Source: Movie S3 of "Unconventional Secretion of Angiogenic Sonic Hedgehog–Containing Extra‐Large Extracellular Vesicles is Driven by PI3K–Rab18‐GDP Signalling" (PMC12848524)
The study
The authors use drugs and Rab18 mutants in cultured human mesenchymal stem cells and mouse NIH3T3 fibroblasts to study how extracellular vesicles carrying the signalling protein sonic hedgehog (SHH) are made and released.

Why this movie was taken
To follow SHH inside living cells during treatment with CID1067700 (CID, 40 µM), a Rab GTPase inhibitor. NIH3T3 cells were transduced with SHHN-EGFP (the N-terminal part of SHH fused to EGFP) and Hsp90α-tagRFP. Only the green channel, SHHN-EGFP, is shown, in greyscale; brighter means more SHHN-EGFP. Time-lapse spinning disk confocal microscopy, reconstructed in 3D. The upper panel ("Horizontal") is the view in the plane of the dish; the lower panel ("Lateral") is the side view. The clock reads hours:minutes:seconds after CID addition, from 00:00:00 to 02:28:07 in the last usable frame, although the legend says the movie spans 1.5 h. White arrows were added by the authors to point out SHHN-EGFP-positive organelles. Scale bar 20 µm according to the movie legend (the related figure says 10 µm).

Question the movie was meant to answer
Does the distribution of SHHN-EGFP in the cell change during CID treatment, and if so where and when, seen from above and from the side?

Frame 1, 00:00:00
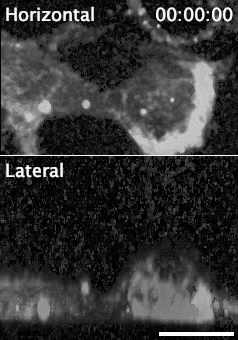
These NIH3T3 fibroblasts make SHHN-EGFP, the signalling half of sonic hedgehog fused to EGFP. From other work, SHH is folded in the ER, passes through the Golgi and reaches the surface or endosomes, from which some leaves on extracellular vesicles. Rab GTPases direct this traffic by recruiting, when GTP-bound, the proteins that move, tether and fuse membranes. CID blocks nucleotide binding to Rab7, but to Rho, Rac, Cdc42 and Ras at similar doses, and it also hampers Rho-dependent integrin activation (PMC4527730). A response here could not by itself be pinned on Rab18, or even on Rabs, and changes in cell shape or adhesion could be drug effects too. The experiment asks whether SHHN cargo is redistributed when these switches are impaired.

At CID addition, SHHN is already very uneven, which serves as the baseline. One tall, domed cell holds most of it in a thick crescent along one side, curving around a dimmer, rounded region that probably includes the nucleus. From the side, this pool lies in the lower part of the cell and the dome's top is weak. The crescent is probably packed ER and Golgi, though no organelle marker is shown, and it looks saturated, so changes inside it could be missed. The flatter neighbour carries faint, mottled signal and a few large round SHHN-positive bodies, possibly endosomes or multivesicular bodies. One more body lies in the thin bridge between the cells, high in the side view. Two small puncta project onto the domed cell's dim region, at heights not yet clear from the side.

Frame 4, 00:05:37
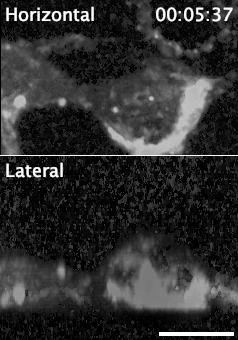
In the first five and a half minutes the domed cell reshapes its main SHHN pool and grows taller, but does not empty the pool. The whole field drifts sideways and upward between time points, so only changes relative to other structures count. The crescent's bright band thins from about 3.4 to 2.7 µm, and the tip of its far arm draws back by several micrometres relative to the neighbour's large body. In the side view the pool spreads wider along the cell base and forms a central peak between two dimmer hollows, while the dome rises about 2 µm above the cell floor. The cell is probably shifting its cytoplasm and ER/Golgi around the nucleus as it changes shape. Ordinary fibroblast motility could do this as readily as early inhibition of Rab or Rho-family GTPases, and no untreated cell is shown.

The large SHHN bodies persist: the low one in the neighbour and the high one in the bridge roughly keep their spacing and heights. The two puncta over the dim region move about 2 µm apart, which suggests they are separate mobile carriers. No new bright bodies clearly form, so organelle-scale redistribution is not yet evident.

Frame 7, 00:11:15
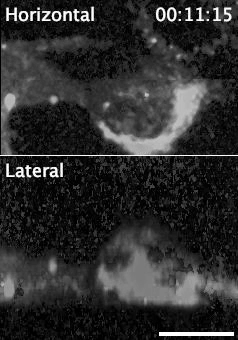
The domed cell still holds its main SHHN pool, but raises part of it: the bridge-facing side of the pool lifts away from the cell base, leaving a dim wedge beneath. The dome also gains about 1 µm above the cell floor, continuing its earlier rise. The cell is probably rounding up or loosening its attachment on that side, carrying its ER/Golgi with it, rather than sending SHHN upward on vesicles; ordinary motility remains possible. The bright crescent thins further, to about 2.2 µm, and its far tip draws back by another 2 µm or so. A straight seam in the image crosses that tip, so its exact shape is uncertain.

The two puncta persist. One moves with the cell and becomes uneven, while the other shifts only about 1 µm relative to it, suggesting confined carriers at this sampling. The neighbour's large body and the bridge body keep their spacing. No clear release from the pool or new large SHHN-positive organelle appears by 11 minutes.

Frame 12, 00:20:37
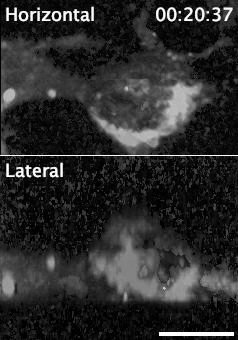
The domed cell is now opening and tilting its main SHHN pool as its own shape changes. From the side, a dim cavity widens between the central peak and the outer flank. The peak climbs about 3 µm beyond the field's drift, the dome itself rises about 2 µm, and the dim wedge under the bridge-facing side grows. From above, the far arm of the crescent gets a ragged inner edge and the bend thins, while the cell shifts slightly toward its neighbour. These changes build gradually, so loosening and rearranging ER/Golgi membranes are more likely than sudden release. Impaired Rab traffic, weaker Rho-dependent adhesion and ordinary rounding all remain possible.

The brighter punctum lies near the dish: a spot at the cell base tracks it exactly in the side view. It creeps about 3 µm toward the bridge relative to the cell, too slowly for sustained motor transport, and a faint SHHN ring lies beside it, possibly a vacuole. The other punctum dims. The neighbour's large bodies hardly change.

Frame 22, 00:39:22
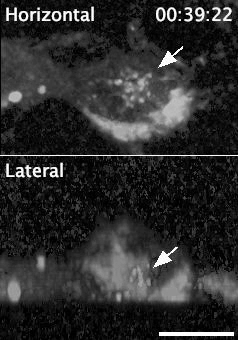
The domed cell is now gathering SHHN into a juxtanuclear cluster of discrete organelles, the first clear organelle-scale redistribution. Granules appear around the faint ring by 24 minutes, and by about 32 minutes, when the authors' arrows first appear, they form a distinct group that then gets denser. From the side, most sit at low to mid height between the central peak and the outer flank, with a few near the base. The ring was therefore probably an early part of this cluster rather than a separate vacuole, and the dim region cannot all be nucleus. A dim oval beside the granules, between them and the bridge-facing part of the crescent, stays free of granules and is the better candidate.

Impaired Rab7-type function could stall endosomes or multivesicular bodies before they fuse with lysosomes, so SHHN accumulates. Golgi fragmentation, or less acid quenching of EGFP in existing compartments, could look similar. The main pool's far arm shortens, but saturation and cell reshaping prevent showing that it feeds the cluster.

The bridge body moves with the domed cell toward the neighbour's low body, which itself shifts slightly to meet it, closing their spacing by roughly 3.5 µm.

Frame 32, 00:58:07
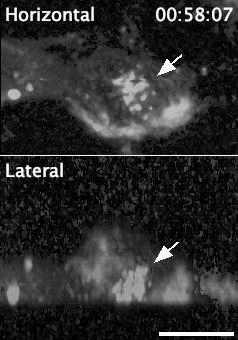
The domed cell keeps concentrating SHHN in the juxtanuclear cluster while its main pool weakens. Separate granules become short chains by about 49 minutes, then thick, bright, lobed bodies with a few round satellites. From the side, they now fill a dense column from the cell base to mid-height. Meanwhile the crescent thins, the central peak becomes dim and patchy, and the outer flank shrinks.

These opposite trends fit SHHN moving from ER/Golgi into compartments it cannot leave, though no transfer is resolved. Bleaching alone would not brighten the cluster, but the reshaping cell could contribute to the pool's dimming. The bodies may be crowded or swollen endosomes rather than fused ones: Rab7 normally supports late endosome fusion, so its inhibition would not favour merging. The chains could equally be Golgi holding cargo when Rab-dependent exit fails.

The dome lowers slightly as its central peak and bridge body shift toward the neighbour, while the cluster stays nearly in place, so it is not simply carried along.

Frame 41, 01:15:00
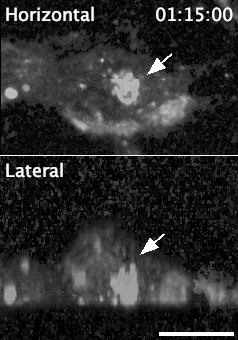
The domed cell is now packing its juxtanuclear SHHN organelles together. Lobed bodies and satellites draw into a nearly continuous mass by about 67 minutes, which by 75 minutes curls around a small dim core. The mass narrows from roughly 10 to 7.5 µm across while standing from the cell base to slightly higher than before, though axial blur exaggerates its height. Saturation hides whether membranes have fused or are only crowded.

Inward gathering suggests microtubule transport toward the centrosome, perhaps at the core. Because Rab7 normally helps recruit dynein to late endosomes, simple Rab7 loss would not readily predict this; a Golgi or recycling compartment, or another dynein adaptor, becomes more plausible.

Meanwhile the main pool keeps dimming, its far arm turning patchy and the outer flank lower, consistent with transfer but not proof of it. A few separate puncta become distinct near the cell base from about 64 minutes, so not every SHHN carrier joins the cluster. The neighbour's large bodies stay unchanged.

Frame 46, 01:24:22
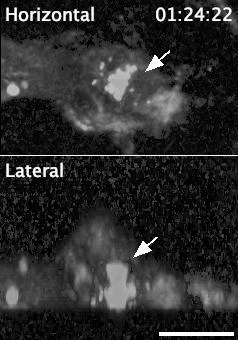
The domed cell completes the inward packing of its SHHN organelles: membranes fill or overlie the cluster's dim core by about 77–79 minutes, and the mass becomes solid and angular. That gap was transient, so my suggestion that it might mark the centrosome loses support. From the side, a narrow upper spike gives way to a broad top, and a waist forms by 84 minutes. Two stacked groups of crowded organelles would explain this, but saturation hides any boundaries between them.

Small SHHN puncta become more distinct around the cluster, mostly low in the cell. One on the bridge-facing side appears to close its gap from roughly 8 to 3 µm, partly because the cluster itself shifts toward it. This is consistent with continuing delivery, although fragments leaving the mass could look similar.

The cell also contracts: its far arm moves inward by about 3 µm as the dome rises and becomes more pointed. The main pool grows fainter and streakier, and the neighbour's large bodies persist.

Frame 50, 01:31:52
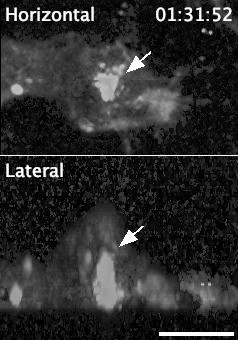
The domed cell draws its juxtanuclear SHHN cluster further beneath the rising dome and toward the bridge. The cluster closes its distance to the neighbour's large body by about 4 µm, gradually; the cell's far edge draws in by about 2 µm, so roughly half of this is the whole cell shortening. The cluster's top climbs roughly 3 µm while its base stays near the dish. The apex rises about 2 µm and the remnant of the central peak rises too, so contraction around the nucleus could stretch the mass upward without new delivery. The cytoplasm between the cluster's top and the cell surface above it does not get thinner, so this climb does not yet bring SHHN closer to the upper membrane. The waist vanishes within two minutes, which weakens my suggestion of two stacked groups.

The cluster now reaches the low bridge-facing punctum, which becomes inseparable from it in both views by about 90–92 minutes. Movement of the mass explains much of this meeting, and contact need not mean fusion. On its opposite edge, small bodies become distinct, so the mass remains at least partly a group of organelles.

The main pool's lower arm fades further. Two spots outside the cell appear only now and lack the usual axial blur, so they do not show SHHN release.

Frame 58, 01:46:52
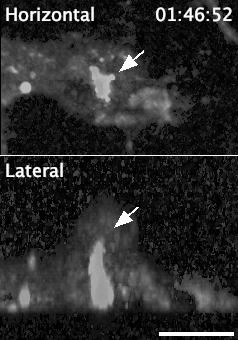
The domed cell's juxtanuclear SHHN mass proves to contain separate lobes, then packs them together again. By about 97 minutes two upright columns stand beside each other from the side, parted by a narrow gap that shrinks over the next few minutes and is gone by 107. From above, two horns form where satellites had bordered the mass. This is easier to explain as organelles sliding and crowding together than as one fused compartment, though saturation still hides membrane boundaries.

A mid-height body on the bridge-facing side probably ends up above the columns and merges visually with their tip. The top climbs about 3 µm over a fixed base, while the dome rises by about as much and the mass's outline from above shrinks by roughly a sixth. The mass therefore gets taller by getting narrower, which fits stretching within a contracting cell and needs little added cargo.

The mass comes about 4 µm nearer the neighbour's large body, but the cell's far edge draws in equally, so the whole cell is pulling toward its neighbour. A low punctum on the mass's outer side now stands clear, so touching the mass did not guarantee fusion. The main pool's lower arm loses its bright end, continuing the depletion, while small puncta become clearer in the neighbour, some perhaps drifting into view.

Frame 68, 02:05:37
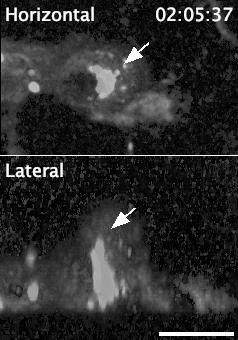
The domed cell's juxtanuclear SHHN mass has stopped climbing as the dome itself stops rising: the mass's top holds about 19 µm above the cell floor from about 110 minutes and its base stays near the dish. Their halting together supports coupling between the mass's height and cell shape. From above, its horns blunt and it becomes shorter and wider. With little new height, further bulk accumulation is not evident, though saturation could hide brightening. The dim oval on the bridge-facing side, now about 8 µm across, becomes clear against the mass's edge, which turns concave there. This is probably the nucleus, so organelles may be pressing against it.

More SHHN carriers now appear along the mass's outer side. The low outer punctum resolves into several bodies from about 120 minutes, and small bodies beside the top become distinct and stand farther from it. Fragments may be leaving, or separate carriers gathering; fission is not resolved.

The neighbour's low body moves about 2 µm toward the domed cell, almost beneath the bridge body. A SHHN spot becomes distinct in the thin strand outside the cell, perhaps cargo in a retraction fibre; release is not shown.

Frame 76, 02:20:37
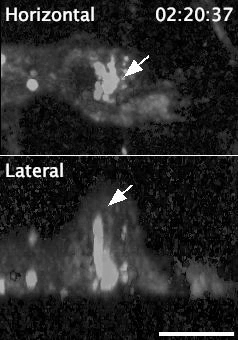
The domed cell loosens its juxtanuclear SHHN mass into separate lobes, which favours crowded organelles over one fused compartment. From above, the mass stays compact until about 02:13, sends out two fingers by 02:15, then opens into thick lobes divided by dim clefts by 02:18–02:20, lengthening from roughly 9 to 12 µm. From the side, it separates into a narrow tall column and a low, outward bulb. Organelles are probably sliding apart, although tubulation or fission of a continuous compartment remains possible.

Spreading makes added cargo hard to judge. The low bridge-facing satellite closes up to the base, so coalescence and loosening coincide. The top climbs about 1.5 µm relative to the cell floor, so the earlier halt was only a pause. The dome shows no matching sustained rise this time, so the column may be moving slightly nearer the upper membrane, though the dome's faint edge is uncertain by about as much.

The lobes bulge toward the dim oval, erasing the concave edge; they may now overlie its rim. Small carriers persist along the outer side without clear dispersal. The main pool and the neighbour's large bodies change little, so this rearrangement is local to the cluster.

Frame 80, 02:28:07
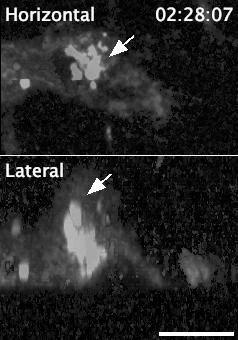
The domed cell goes on remodelling its juxtanuclear SHHN mass rather than dispersing it. Until about 02:26 the change is gradual: the low bulb reaches outward until it touches the satellites on that side, while the tall column roughly keeps its height. Small bodies along the mass's upper outer edge become rounder and more distinct, so organelles are probably crowding on one side while carriers gather, or break off, on another.

In the last step the mass appears abruptly broader, with two staggered tips and a base farther above the dish. The cell may have contracted or lifted, but a straight seam clips both the mass and the neighbour's large body, and what lies above it jumps about 5 µm while what lies below moves little more than 1 µm, so this displacement is unreliable.

Across the movie, SHHN first gathers sideways from about 24–32 minutes into a juxtanuclear organelle cluster while the main pool dims; the cluster then becomes a tall column, mostly between about 84 and 110 minutes, as the dome rises with it. Impaired Rab-dependent trafficking could explain the gathering, and contraction of the cell much of the height. Without an untreated cell or organelle markers, neither Rab18 dependence nor organelle identity is established.

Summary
NIH3T3 cells normally move SHH from ER and Golgi through carriers and endosomes toward the surface or vesicle release, with Rab GTPases directing each step. At CID addition, the domed cell holds most SHHN-EGFP in a thick, low, peripheral crescent, probably ER/Golgi. Over 20 minutes this pool thins, opens and tilts while the dome rises about 5 µm. SHHN then redistributes in two phases. From about 24–32 minutes, SHHN-positive granules gather sideways into a juxtanuclear cluster, which becomes a lobed mass by 58 minutes and packs tightly by 75–84 minutes, while the crescent dims and breaks up. From about 84 to 110 minutes the mass grows from roughly 12 to 19 µm tall over a fixed base and narrows late in this phase, as the dome rises and the whole cell pulls toward its neighbour. It pauses, then loosens into lobes by 135–140 minutes without dispersing. Cargo probably enters organelles that it leaves poorly, although transfer, organelle identity and fusion are unresolved. The large bodies in the neighbour and bridge persist, but the bridge body and the low body come together, from about 11 µm apart sideways to almost none.

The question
Yes, in this cell SHHN-EGFP redistributes during CID treatment, from a broad peripheral pool to a compact juxtanuclear organelle cluster. From above, compare 00:00 and 20:37 with 01:15:00, where a bright mass stands apart from the weakened crescent. From the side, it stands about 11 µm tall at 01:15:00, 18 µm at 01:46:52 and 20 µm at 02:20:37; the last frame contains a field jump and should not be used. The dome rises by about as much during the main climb, so the side view does not show SHHN clearly approaching the upper membrane. The movie answers where and when clearly for one cell, but the cause only partly. It shows no untreated cell; saturation limits intensity comparisons and bleaching was not controlled; CID blocks Rho-family and Ras GTPases as well as Rab7 (PMC4527730); and release is never seen. In the study's 24-hour movie, a vehicle-treated cell also appears to hold bright SHHN bodies around a dim centre, so perinuclear SHHN alone is not a signature of the drug.

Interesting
The mass repeatedly packs and loosens: two columns part at about 97 minutes, close by 107, and lobes reopen by 140. This suggests tethered, crowded organelles rather than one fused compartment (moderate confidence). Super-resolution imaging or correlative electron microscopy, plus photobleaching of one lobe, would test continuity.

The cluster gains height as the dome rises, and both halt at about 110 minutes. Cell contraction or loosened adhesion probably stretches it upward (moderate confidence), perhaps because CID also hampers Rho-dependent integrin activation; microtubule motors stacking organelles beside the nucleus remain possible (low confidence). Membrane and microtubule markers, with nocodazole, dynein inhibition or blebbistatin applied separately, and a more Rab-selective block, could distinguish these. Calibration also matters, because my distances assume the 20 µm scale bar.

The neighbour forms no such cluster while the SHHN-rich cell does. Sensitivity might depend on expression level or existing secretory load (low confidence; two cells, one only partly in view). Many treated and vehicle-treated cells, graded by SHHN-EGFP level and labelled for Golgi, Rab7, LAMP1 and CD63, would test this; Rab18 mutants could probe Rab dependence.

